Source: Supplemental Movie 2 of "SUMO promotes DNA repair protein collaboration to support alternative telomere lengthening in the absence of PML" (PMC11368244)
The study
The authors work with human U2OS osteosarcoma cells, which maintain telomeres without telomerase (alternative lengthening of telomeres, ALT). They use PML knockout U2OS cells, which lack PML nuclear bodies, and ask what the small protein modifier SUMO does at telomeres there. One tool is a chemical dimerizer (TFH) that binds both eDHFR and the Halo enzyme, so it can link two proteins carrying these tags.

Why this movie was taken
It is the live test with normal SUMO3; a companion movie uses a SUMO3 mutant. Living PML knockout U2OS cells express mCherry-eDHFR-SUMO3 and 3xHalo-GFP-TRF1 (TRF1 is a telomere protein, so GFP marks telomeres). Dimerizer was added after the first time point. Left panel: composite, SUMO3 magenta and TRF1 green; middle: SUMO3 alone, grey; right: TRF1 alone, grey. The clock, top right, runs from 0 to about 150 min, one frame about every 5 min. A white box added by the authors marks a region to follow. Scale bars 5 µm.

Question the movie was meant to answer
After the dimerizer is added, do the distribution of SUMO3 and the number, size, shape or position of the TRF1 foci change, and if so how and when?

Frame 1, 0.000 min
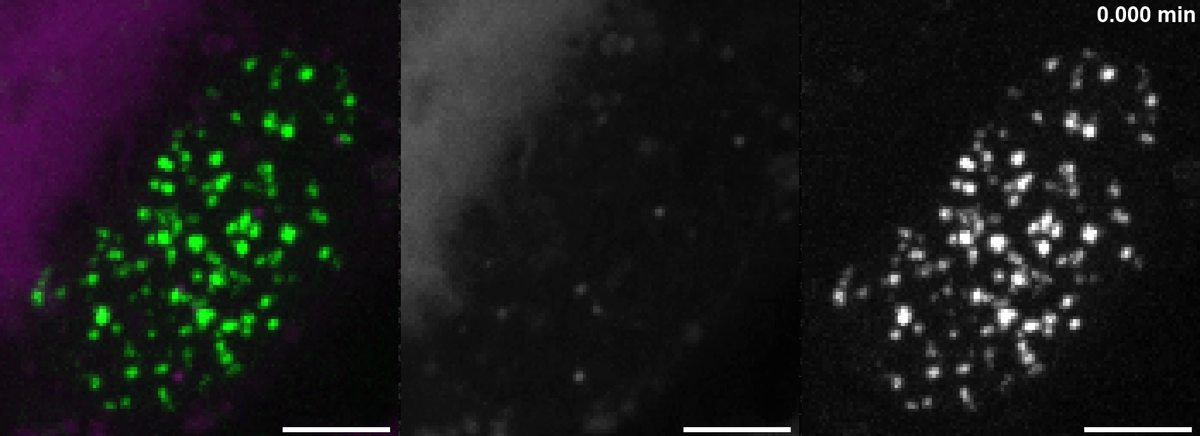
The telomeres of this PML-knockout U2OS nucleus are still scattered and carry no general excess of SUMO3, which is the baseline before dimerizer. TRF1 binds double-stranded telomeric repeats, so each GFP focus is a chromosome end or a few unresolved neighbours. Roughly a hundred foci fill the nucleus, from faint to very bright, which fits the uneven telomere lengths known in ALT cells, although overlap between neighbours also adds to brightness. Some foci already touch, forming short chains.

In ordinary ALT cells, telomeres gather in PML bodies, where SUMO-modified proteins and partners with SUMO-interacting motifs hold one another through many weak contacts, and recombination-based repair extends the ends [PMC6814596]. Without PML, that scaffold is missing. TFH should link eDHFR-SUMO3 to Halo-TRF1, testing whether SUMO3 concentrated on telomeres can itself recruit partners and draw telomeres together.

For now SUMO3 is faint and diffuse in this nucleus. It also forms about six small, crisp dots of unknown nature: three sit beside some of the brightest telomere foci and three lie away from any bright telomere. The much stronger, smooth SUMO3 signal alongside probably belongs to the body of a neighbouring cell that expresses more SUMO3; its nucleus is not clearly in view, so whether it also carries tagged TRF1 cannot be judged yet.

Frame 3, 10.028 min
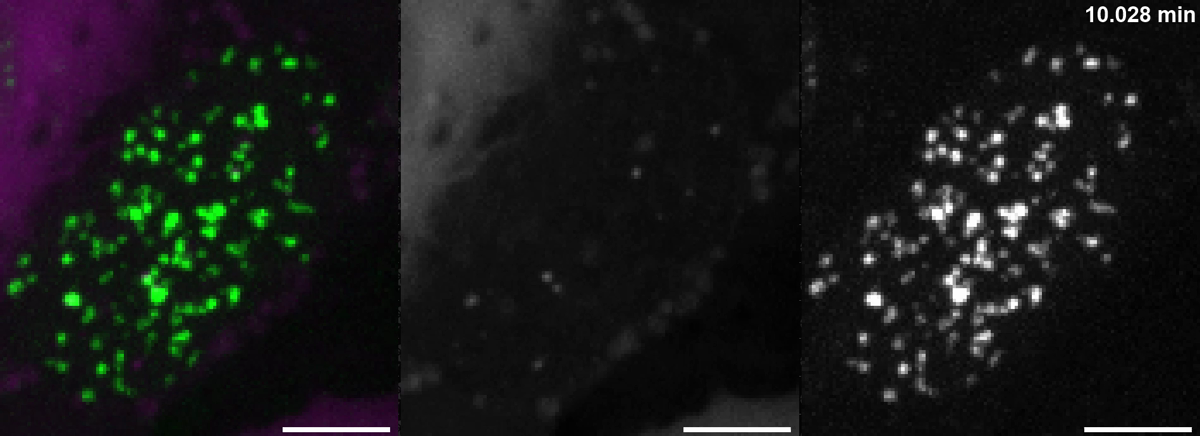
Ten minutes into the time course, SUMO3 has not visibly accumulated on telomeres in general, and most chromosome ends remain separate. The nuclear SUMO3 signal is still faint and diffuse. Its few pre-existing dots travel with the nucleus, which shifts by more than a micrometre, and keep roughly the same spacing, so they are probably nuclear structures. Three of them have stayed on or beside the same three bright TRF1 foci since 0 min. That constancy is hard to explain by chance, and because it was there at the start it is not dimerizer recruitment.

The telomeres jostle over short distances. Near one end of the nucleus, two bright foci about a micrometre apart have closed into a single patch by 5 min; at 10 min it is still together but two-lobed. Near the centre, the brightest focus now touches a neighbour. Ordinary chromatin motion can produce such contacts, and without SUMO3 enrichment there is no reason yet to credit the dimerizer. TFH may still be entering the cell and bridging the two tagged proteins, or the low SUMO3 level here may make early recruitment hard to detect.

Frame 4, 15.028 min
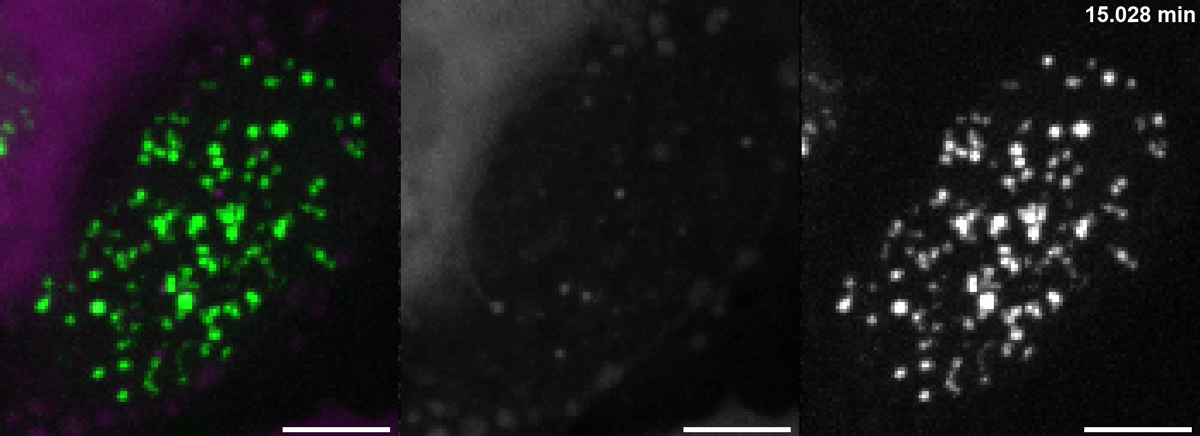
SUMO3 still shows no general enrichment at the telomeres 15 minutes in; its only telomere-associated dots are the ones that were there from the start. The nucleus has shifted by about a micrometre again, and three SUMO3 dots remain on or beside the same bright TRF1 foci, including the brightest one and its neighbour. Since this pairing already existed at 0 min, these are probably SUMO-rich structures next to a few telomeres, not early recruitment. Other dots still lie away from TRF1. At most, a trace of SUMO3 is beginning to appear at a few bright foci.

Most telomeres keep their neighbours, so the nucleus has mainly moved as a whole while local chromatin motion rearranges contacts. The patch near one end has become one large, round focus: two telomere foci appear to have merged before any clear SUMO3 loading, which shows that such joining does not need visible SUMO3. A central group may be slightly tighter. However, the brightest focus and its neighbour have moved a little apart, and a nearby chain has split. This two-way traffic shows contacts can still reverse, so it is not yet sustained clustering.

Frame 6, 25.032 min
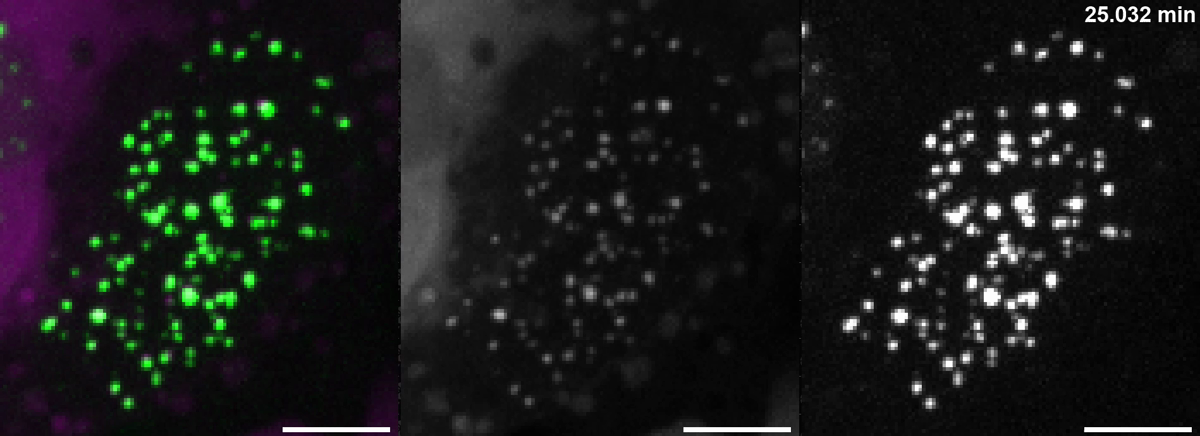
SUMO3 is now loading onto telomeres across the nucleus. By 20 min, faint SUMO3 dots appear at many TRF1 foci, and by 25 min they form a clear map of the telomeres, brightest at several of the largest foci. This broad match is best explained by TFH bridging eDHFR-SUMO3 to Halo-TRF1. More TRF1 offers more docking sites, and the delay probably reflects dimerizer entry and binding. A dot near the centre, away from TRF1, fades as the telomeric signal rises, so not all the early dots were recruitment.

Recruitment precedes any obvious clustering: the foci remain as numerous as before, about a hundred, and spread through the nucleus. Many look rounder and better separated, and the central three-lobed group has become a tighter two-lobed patch. The total TRF1 signal hardly changes while its foci sharpen, so the same protein is drawn into tighter spots. Blur from nuclear movement is unlikely to explain all of this, because the early SUMO3 dots were already crisp at 0–15 min; early compaction is possible, though the two channels may blur differently. SUMO3 is therefore in place, while SUMO-driven telomere coalescence is not yet established.

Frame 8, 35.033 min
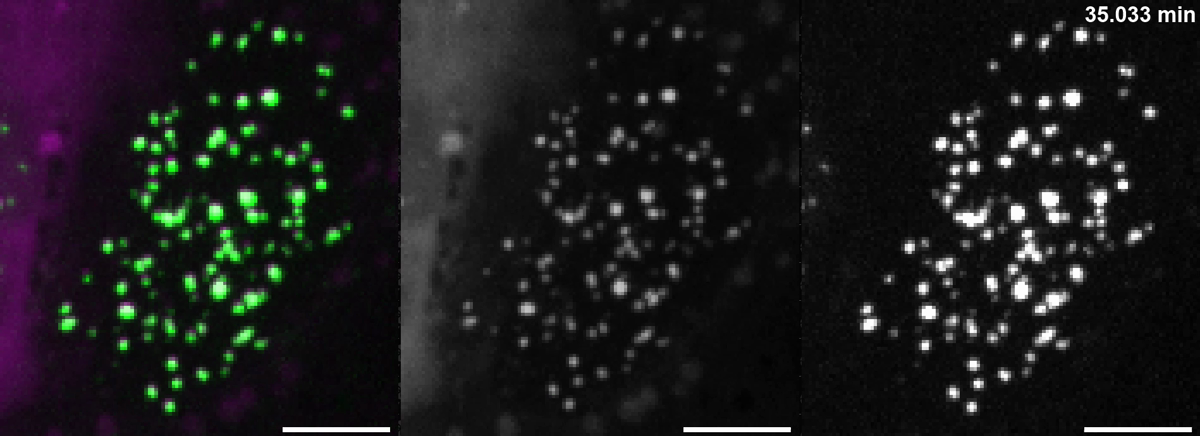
SUMO3 keeps loading onto the telomeres, emptying the free pool around them, and small neighbouring groups are starting to gather. The SUMO3 signal at TRF1 foci strengthens through 30 and 35 min, and even many weak telomeres now have a SUMO3 partner, as expected if TFH continues to fill available TRF1 sites. Meanwhile the diffuse SUMO3 inside the nucleus falls by about a third, and the nucleus, at first brighter than its own cytoplasm, no longer is. The telomeres are therefore probably acting as a sink for free nuclear SUMO3.

The tighter central patch noted at 25 min was not stable: by 30 min it has opened into a bright pair and a separate lower focus. By 35 min the pair looks like one large, round focus, while the lower one stays apart. Nearby, two patches join into a bar, and toward the lower end small foci draw into an elongated body. Rounding would fit liquid-like fusion, perhaps through SUMO binding to partners with SUMO-interacting motifs, but close overlap could look the same.

Contacts still reverse: an upper focus that looked single at 30 min is two-lobed again at 35. Most telomeres remain separate, so clustering is local and early.

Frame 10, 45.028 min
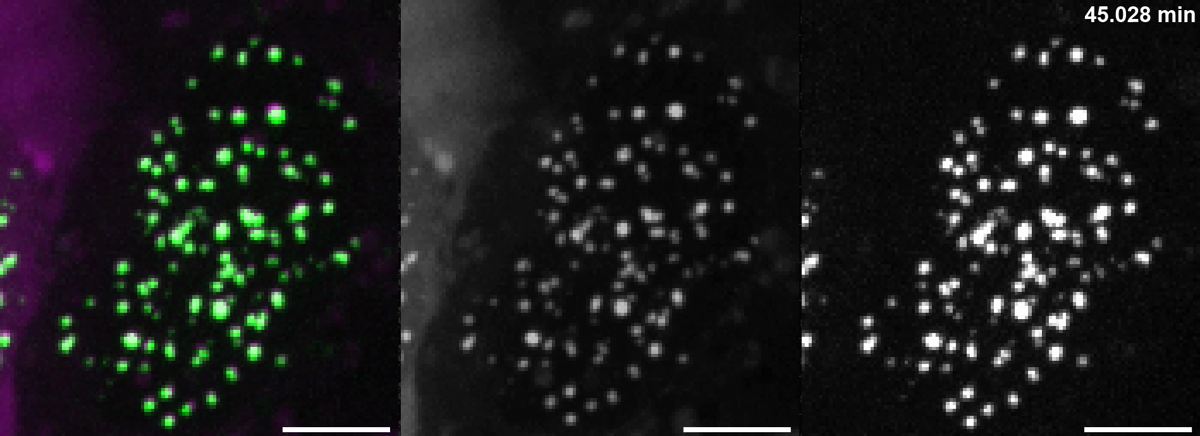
Telomeres coated with SUMO3 are now making and breaking contacts, and a few small groups are resolving into compact foci. Near the lower end, the elongated body is a single round focus by 40 min and stays round at 45. The upper two-lobed focus is still stretched at 40 but round by 45. Rounding within minutes fits liquid-like coalescence, probably through SUMO holding SUMO-interacting partners, although a two-lobed focus turning end-on could look alike.

Other contacts are looser. The bar loosens into a chain of small foci at 40, then partly regathers, leaving one member outside. The large central focus that looked single at 35 min is two-lobed again, so that apparent fusion was incomplete or only overlap.

SUMO3 is still loading: its total at the telomeres is about a quarter higher than at 35 min, but each 5-min step is now smaller, so recruitment is slowing. The diffuse nuclear SUMO3 stays low, and the nucleus looks like a dark oval studded with bright telomeres. Most telomeres remain separate. At the edge of the SUMO3-rich neighbouring cell, TRF1 foci that showed no distinct SUMO3 at 35 min now carry it, so recruitment is not limited to one nucleus.

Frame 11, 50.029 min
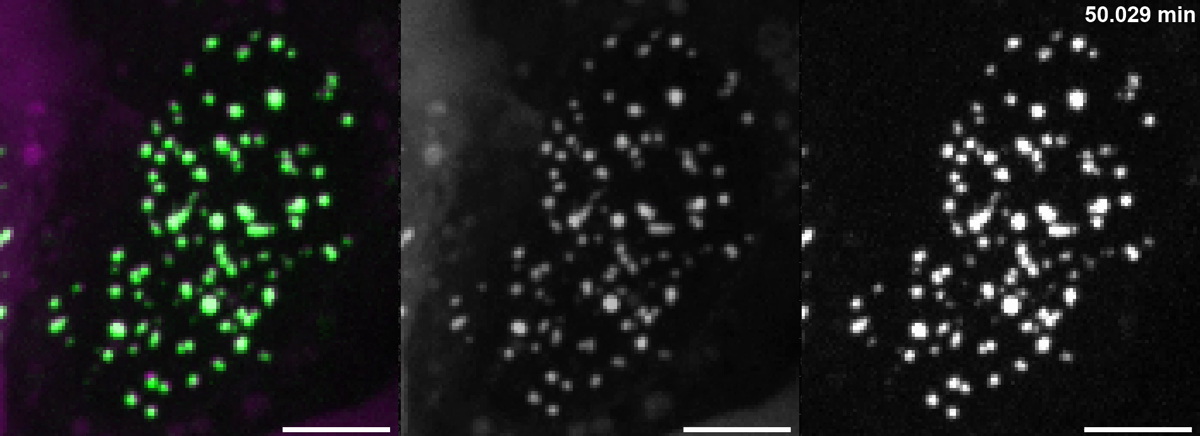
Telomeres carrying SUMO3 are joining into elongated groups that have not rounded up. Near the centre, the bar that had partly regathered now tapers into a thin tail, where faint foci seen just beyond its end at 45 min appear drawn into line with it. A clump nearby has straightened into a short chain, and a short bar lies beside the bright two-lobed patch. SUMO3 follows these shapes, including the tail.

Isolated foci stay round, so motion blur alone is an unlikely cause. Probably SUMO-dependent contacts hold the telomeres together while their chromosomes pull on them, stretching the groups and slowing fusion; foci lining up by chance could look similar.

The nucleus also rotates or shears slightly, its lower end moving nearly a micrometre while the upper end moves less sideways. Most foci keep their neighbours, and SUMO3 shows no clear further gain, which supports slowing recruitment. Clustering is still local.

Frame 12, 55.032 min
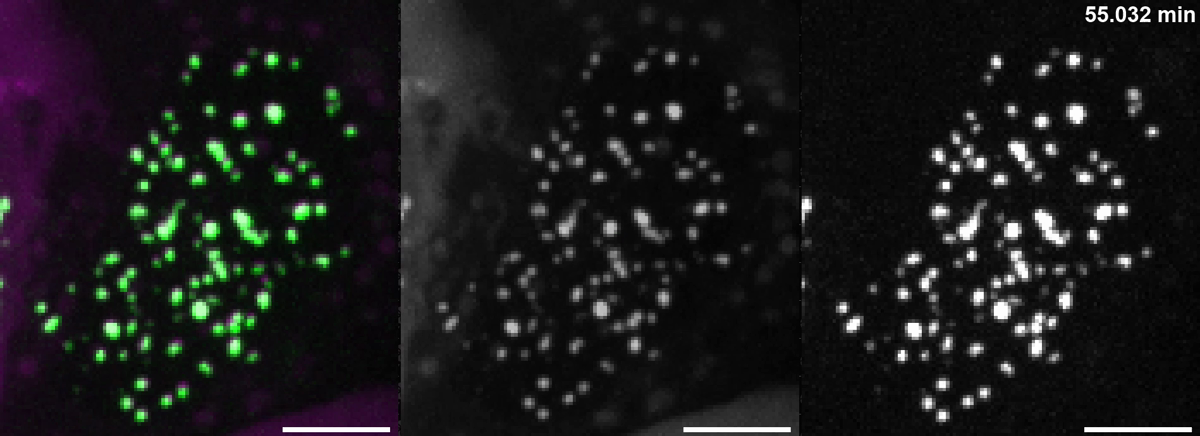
Telomeres carrying SUMO3 are joining end to end faster than the joined groups can round up, while weaker contacts keep breaking. Near the centre, the bright two-lobed patch and the short bar beside it have become one curved body that SUMO3 follows along its length. The tapered group keeps its tail, so this alignment has now lasted two frames and chance is less likely. Slow fusion is probably due to each telomere being tethered to its own chromosome, with SUMO contacts strong enough to hold neighbours but not yet to pull them into a sphere.

Elsewhere, a three-lobed clump toward the lower side opens into separate foci, a close pair splits, and one patch appears to lose a lower partner while touching another beside it. The upper end of the nucleus also moves slightly toward the lower end, which could bring some foci together passively. SUMO3 shows no clear further gain, so the change is in how telomeres associate, and most remain separate.

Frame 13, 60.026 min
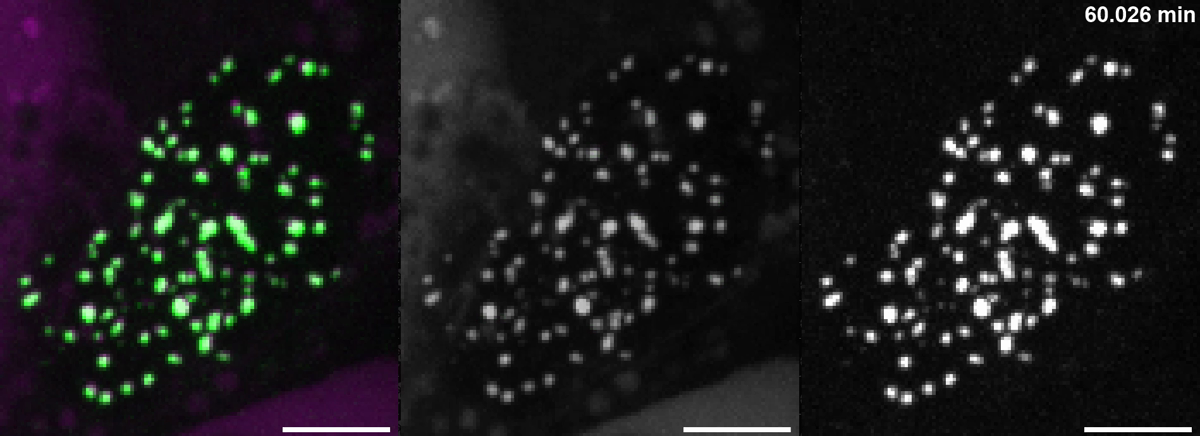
The telomeres coated with SUMO3 are tightening some of their joined groups, while weakly attached members drop away. Near the centre, the curved body formed at 55 min persists as a straighter, more even rod, and the lobed chain below it is also smoother; SUMO3 follows both. Smoother outlines without rounding fit slow merging of telomeres still tethered to their chromosomes, though lobes could also blend optically. Toward the upper end, the bright part of another chain is now a round focus, its fainter partners a separate pair beside it. That could be fusion of the strongly bound members, a break, or a change in viewing angle.

The tapered group keeps its tail for a third frame but loses contact with a small neighbour, so attachments differ in stability.

The nucleus rotates or shears markedly, its two ends moving more than a micrometre in opposite directions. The central groups survive this, which suggests real cohesion, but most telomeres remain separate and SUMO3 loading shows no obvious further rise.

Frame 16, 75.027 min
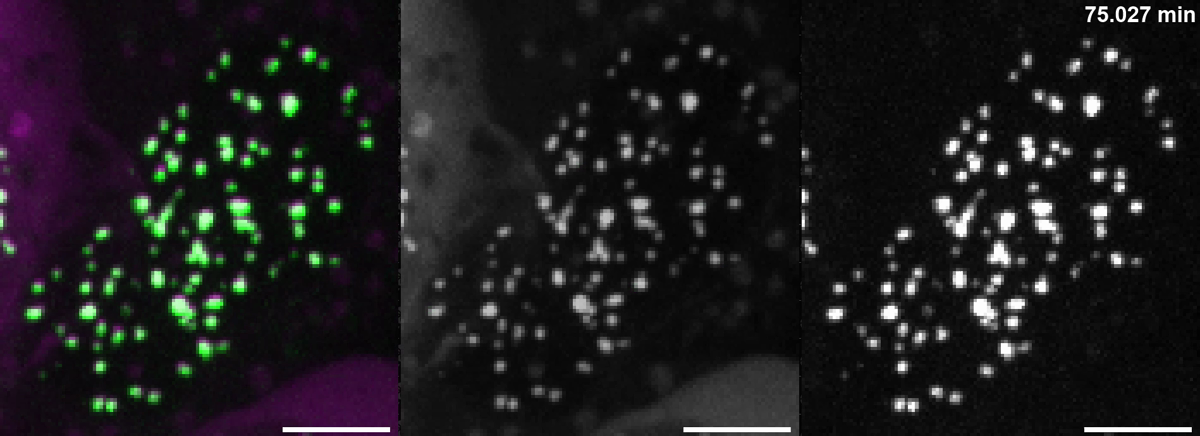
The SUMO3-coated telomeres hold one another in groups that exchange, lose and regain members rather than fusing for good. The central rod shows this best: it notches by 65 min, parts into two patches at 70, and by 75 these touch again side by side. The smooth rod at 60 min was therefore not a completed fusion, as I had suggested it might be becoming. Probably many weak SUMO contacts keep the partners near each other while chromatin tethers pull them apart.

Other groups gain material. The tapered group keeps its tail throughout and picks up a small neighbour at 70 min, making a fork. The chain below shortens into a compact three-lobed clump at 75, and the large focus beneath it gathers small foci at its edge. Toward the upper end, however, a round focus resolves into two lobes.

SUMO3 follows these rearrangements, and its amount at the telomeres is still creeping up, by roughly a tenth since 60 min, so the coat thickens slowly while partners are being exchanged. Most telomeres still stand alone.

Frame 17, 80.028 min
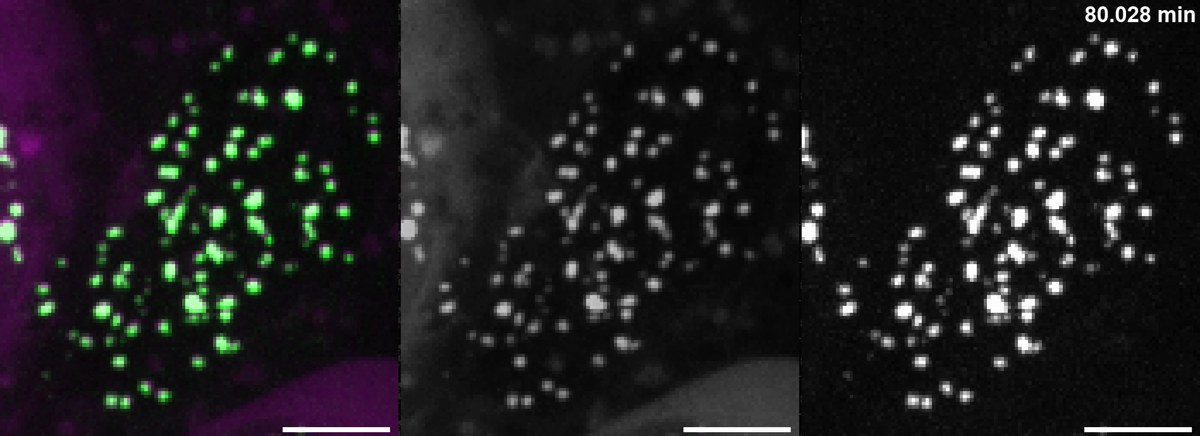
The SUMO3-coated telomeres keep swapping partners, while the largest group is becoming an anchor that holds its members. Toward the upper side of the fork, a two-lobed focus appears to split and one half joins the focus beneath it as a short bar. Close by, two small foci draw into one elongated body, but an upper pair starts to part. Such exchange fits many weak, reversible SUMO contacts acting between telomeres on separate chromosomes.

The large lower focus looks broader and rounder, with its small satellites still at its edge and another focus now close above it. Probably more SUMO3-loaded material offers more binding sites and makes escape harder. In contrast, the three-lobed clump sheds a lobe, so its compaction did not last, and the two halves of the former rod separate again but stay close. The fork with its tail persists.

SUMO3 follows these shapes, and its telomeric signal is again slightly stronger than at 75 min; part of that step also appears in TRF1, so focus may contribute. Most foci remain separate.

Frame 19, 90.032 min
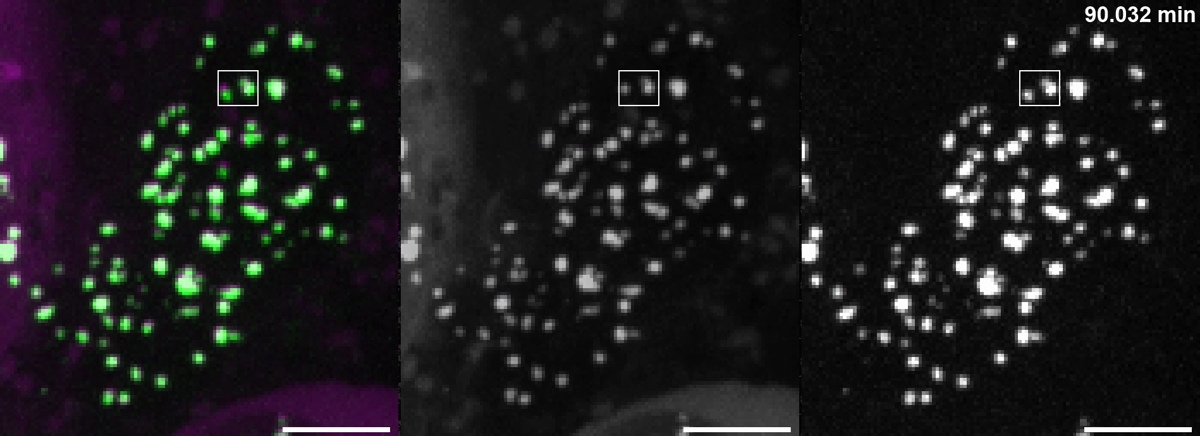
The SUMO3-coated telomeres continue to remodel their groups, and even the longest-lasting attachments prove reversible. The fork comes apart: at 85 min its thin arm begins to separate from the bright base, and by 90 the base is a separate round focus while the remaining small foci form a bent chain reaching the neighbour above. Its long survival therefore did not mean permanent fusion. Probably chromatin tethers pulled it open while free SUMO contacts allowed partners to change.

Elsewhere the balance favours gathering. On the far side of the nucleus, a trailing chain shortens into a thick two-lobed bar. Above the centre, three separate foci line up in contact, and a nearby loose trio tightens into a clump. The large lower focus stretches at 85, then broadens again with satellites still attached, supporting its role as an anchor.

In the authors' box, a small telomere focus now stands about a micrometre from a brighter, two-lobed one it nearly touched at 85 min. Both carry SUMO3, whose loading shows no clear further gain.

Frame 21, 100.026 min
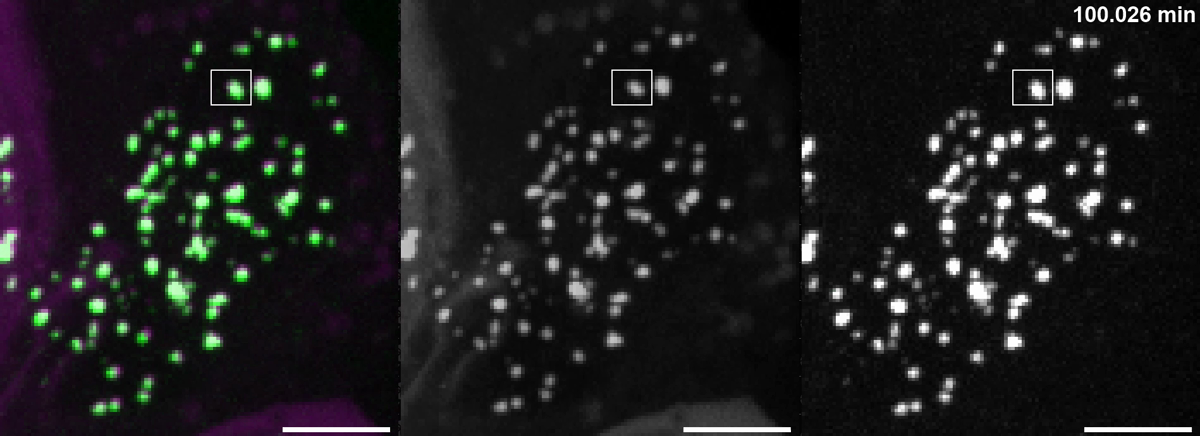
Two SUMO3-coated telomere groups in the authors' box appear to fuse, the clearest coalescence so far. The small focus and its brighter, two-lobed neighbour, about a micrometre apart at 90 min, form a short bar by 95 and a single, slightly oval focus by 100, with SUMO3 following. Joining and then compacting within about ten minutes fits liquid-like fusion, probably driven by SUMO binding to SUMO-interacting partners. Overlap in depth remains possible until the focus proves stable. The large focus beside it comes close but stays separate, so proximity alone does not guarantee fusion.

Elsewhere, exchange continues. Near the centre, a thin string of faint telomere signal now nearly bridges a bright focus and the lobed clump below it, and a nearby bar gains small foci at its end. The far-side bar broadens into three lobes. However, the three foci aligned above the centre separate, and the neighbouring trio releases one member, so neither gathering at 90 min lasted.

